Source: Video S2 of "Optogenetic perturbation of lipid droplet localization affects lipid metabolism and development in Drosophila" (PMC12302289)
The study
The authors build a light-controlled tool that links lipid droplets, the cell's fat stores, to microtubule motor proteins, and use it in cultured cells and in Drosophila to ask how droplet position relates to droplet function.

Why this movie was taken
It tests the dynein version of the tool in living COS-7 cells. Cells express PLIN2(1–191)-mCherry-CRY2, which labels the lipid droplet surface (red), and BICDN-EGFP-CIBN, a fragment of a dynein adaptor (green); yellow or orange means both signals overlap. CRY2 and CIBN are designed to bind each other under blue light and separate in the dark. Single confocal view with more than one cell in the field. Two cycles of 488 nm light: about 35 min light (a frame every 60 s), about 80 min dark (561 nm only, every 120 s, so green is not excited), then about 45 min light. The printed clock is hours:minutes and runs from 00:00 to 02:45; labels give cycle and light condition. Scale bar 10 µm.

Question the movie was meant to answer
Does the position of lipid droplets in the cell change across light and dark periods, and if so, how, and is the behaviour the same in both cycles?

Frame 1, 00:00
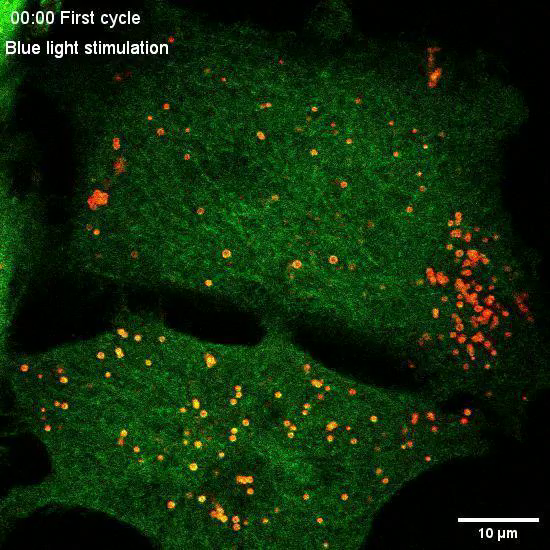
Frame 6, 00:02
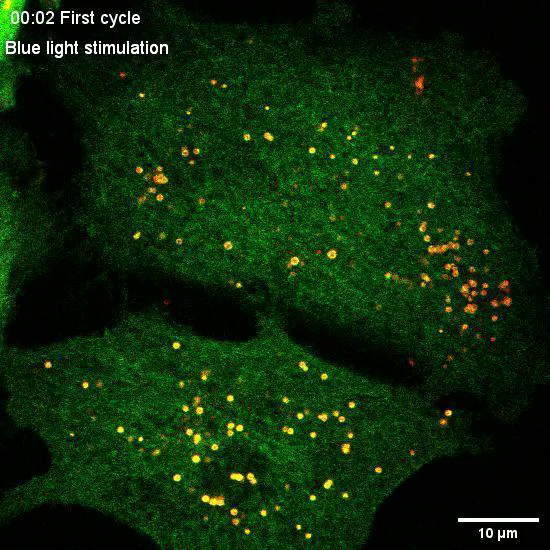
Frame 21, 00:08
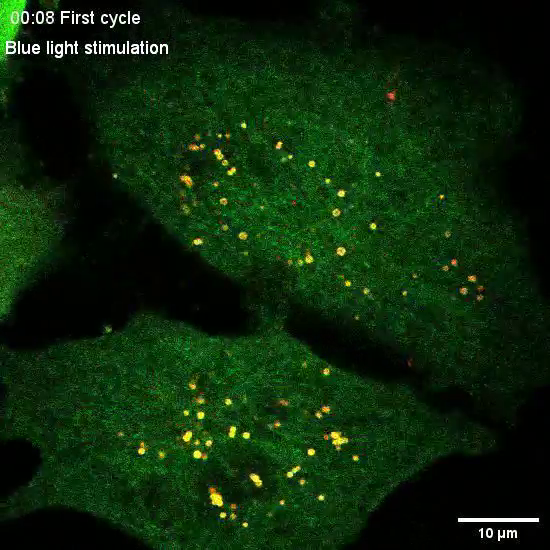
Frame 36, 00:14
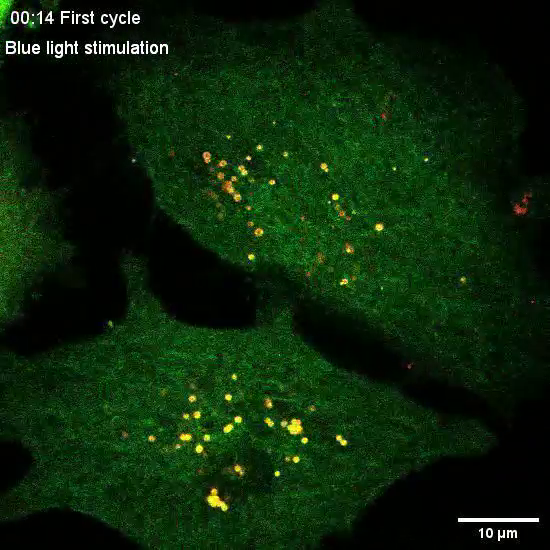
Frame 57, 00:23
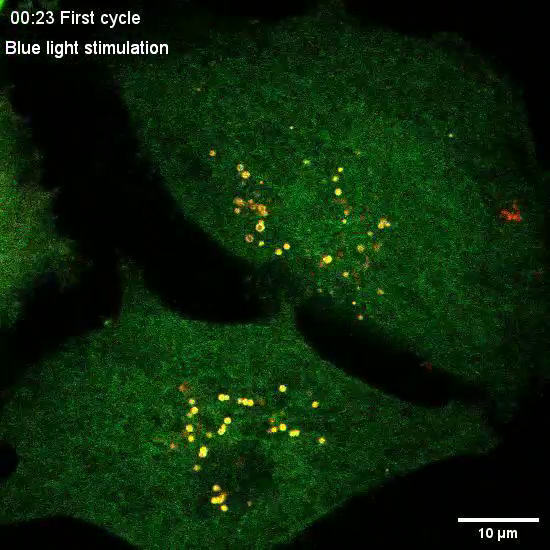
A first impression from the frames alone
A marginal droplet crowd is emptied by dynein, then re-forms in nearly the same place in darkness. Seen: several dozen droplets crowd one margin at 00:00 and leave within minutes of light. A dense crowd is back in roughly the same part of the cell by 01:40, and light empties it again from 01:57. The rest of the periphery gains only scattered droplets. Inference: the site keeps an identity without its droplets, for example converging plus ends, a local ER or mitochondrial domain that tethers droplets, or a local lipid-handling zone. Undirected spreading by kinesin would be expected to populate several margins. Only one cell and one dark period show this.

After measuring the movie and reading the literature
Emptied fat-droplet crowd returns to same corner
In one of two cells, a crowd of fat droplets at one corner was pulled inward by light and gathered again within a few micrometres of the old spot during darkness, but the neighbouring cell did not rebuild its own crowded side and the cause was not tested.

Tests not available come first: microtubules, ER and motors were not imaged in this cell, only one dark period exists, and none of the five other movies opened repeats dynein light followed by dark. The cause is therefore untested.

The observation itself holds, in one of two measurable cells. At the start several dozen lipid droplets crowd the lower-right corner of the upper cell. Blue light, which links droplets to dynein, cut spots in that margin from 63 to about 14 in six minutes and to 3-6 later. In darkness the corner stayed nearly empty for 20 minutes, then filled to about 27 spots. A second light period cleared the margin again, from 48 to 7 spots. The new density peak lay about 2-4 µm from the old one. Across 16 analysis settings the densest sector was the same in 8 and adjacent in 8, and the sector match beat every rotation in 15. The margin is thin and dim, so thick cytoplasm is unlikely.

Other counts speak against a general rule. The lower cell's crowded right arm was never its densest sector again (0 of 12 settings), and its sector match never beat the rotations. Two smaller clumps in the upper cell were only partly rebuilt.

Does the site keep an identity? That cannot be told. The finder's premise that kinesin should fill several margins evenly is not safe: in the one two-cycle kinesin cell, droplets pile at a few tips and corners, partly the same ones in both cycles, though one pile was not repeated. Outward transport on a persistent, uneven microtubule array is my best guess, about one in two. I first favoured a simpler version, that droplets go to the farthest corner. With one centre that fitted: removing reach cut the match from 0.75 to 0.41, equalled by another rotation. With other centres the corner is not the farthest point, and in the lower cell the farthest arm did not refill. A selected set of tracks is plausible, since kinesin-1 is selective in COS cells and droplets use detyrosinated tracks. A rigid tether gets no support from pattern persistence. Coincidence is possible with one return.

The source paper reports reversal as a radial fraction (Fig. 2F); I found no account of return to a site in the passages read or in Figs 1-3. What is left as new is a single return, worth testing over several cycles with labelled microtubules.

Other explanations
1. A subset of stable or modified microtubules leads to that corner (about 18%; a specific form of the above). FOR: kinesin-1 uses a subset of tracks in COS cells; droplets disperse on detyrosinated microtubules. AGAINST: no track marker here.
2. A local tether or lipid-handling domain that outlasts the droplets (about 10%). FOR: the site match survives changes of centre in the upper cell and is poorly explained by reach for some centres. AGAINST: lower cell shows no match; crowd droplets show no more 2-min pattern persistence than perinuclear ones (0.73 against 0.83), though crowding lowers this measure.
3. Coincidence, or one of few possible corners (about 12%). FOR: 1 of 2 cells, one return; same sector by chance is 1/12, same or adjacent 1/4. AGAINST: compact crowd within 2-4 µm of the old peak.
4. Residual CRY2 self-association as main cause (about 7%). FOR: authors admit weak self-aggregation. AGAINST: explains compactness, not place.
5. Thick cytoplasm or focus (about 3%). AGAINST: dim margin; light empties it twice while the cell stays in view.

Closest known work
Nearest: PMC12302289 (source, opened in passages and figures): same reversal as a radial fraction; left as new is only the same-site return in 1 of 2 cells.
PMC2749942 (opened, passages): kinesin-1 prefers a subset of microtubules in COS cells; a possible basis, but no droplets and no repeated return.
PMC4446796 (opened, passages): droplets disperse outward on detyrosinated microtubules in starvation and recluster when these are reduced; different trigger, no same-site return.
PMC3240744 (abstract only): Arl8 and SKIP link lysosomes to kinesin-1; different organelle.
PMC11743975 (abstract only): optogenetic mitochondrial aggregation; no positional return mentioned. Earlier optogenetic motor-recruitment papers did not appear in ten searches and remain unread, so absence is not shown.

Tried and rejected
Thick-cytoplasm artefact: unlikely. Residual seed: corner spots were 0-3 for the first 20 min of dark. Rigid tethering: no extra persistence. Simple farthest-corner geometry, my first reading: weakened because it depends on the chosen centre and fails in the lower cell. Frame repeats: 3-fold holds identified. The cell edge moves several µm, so place is good only to a few µm. Cell masks are hand-drawn, and the 01:56 dark frame uses the 01:57 outline. Detection over-counts noise and the bright left cell, so whole-field totals were not used. Identity of returning droplets unknown.

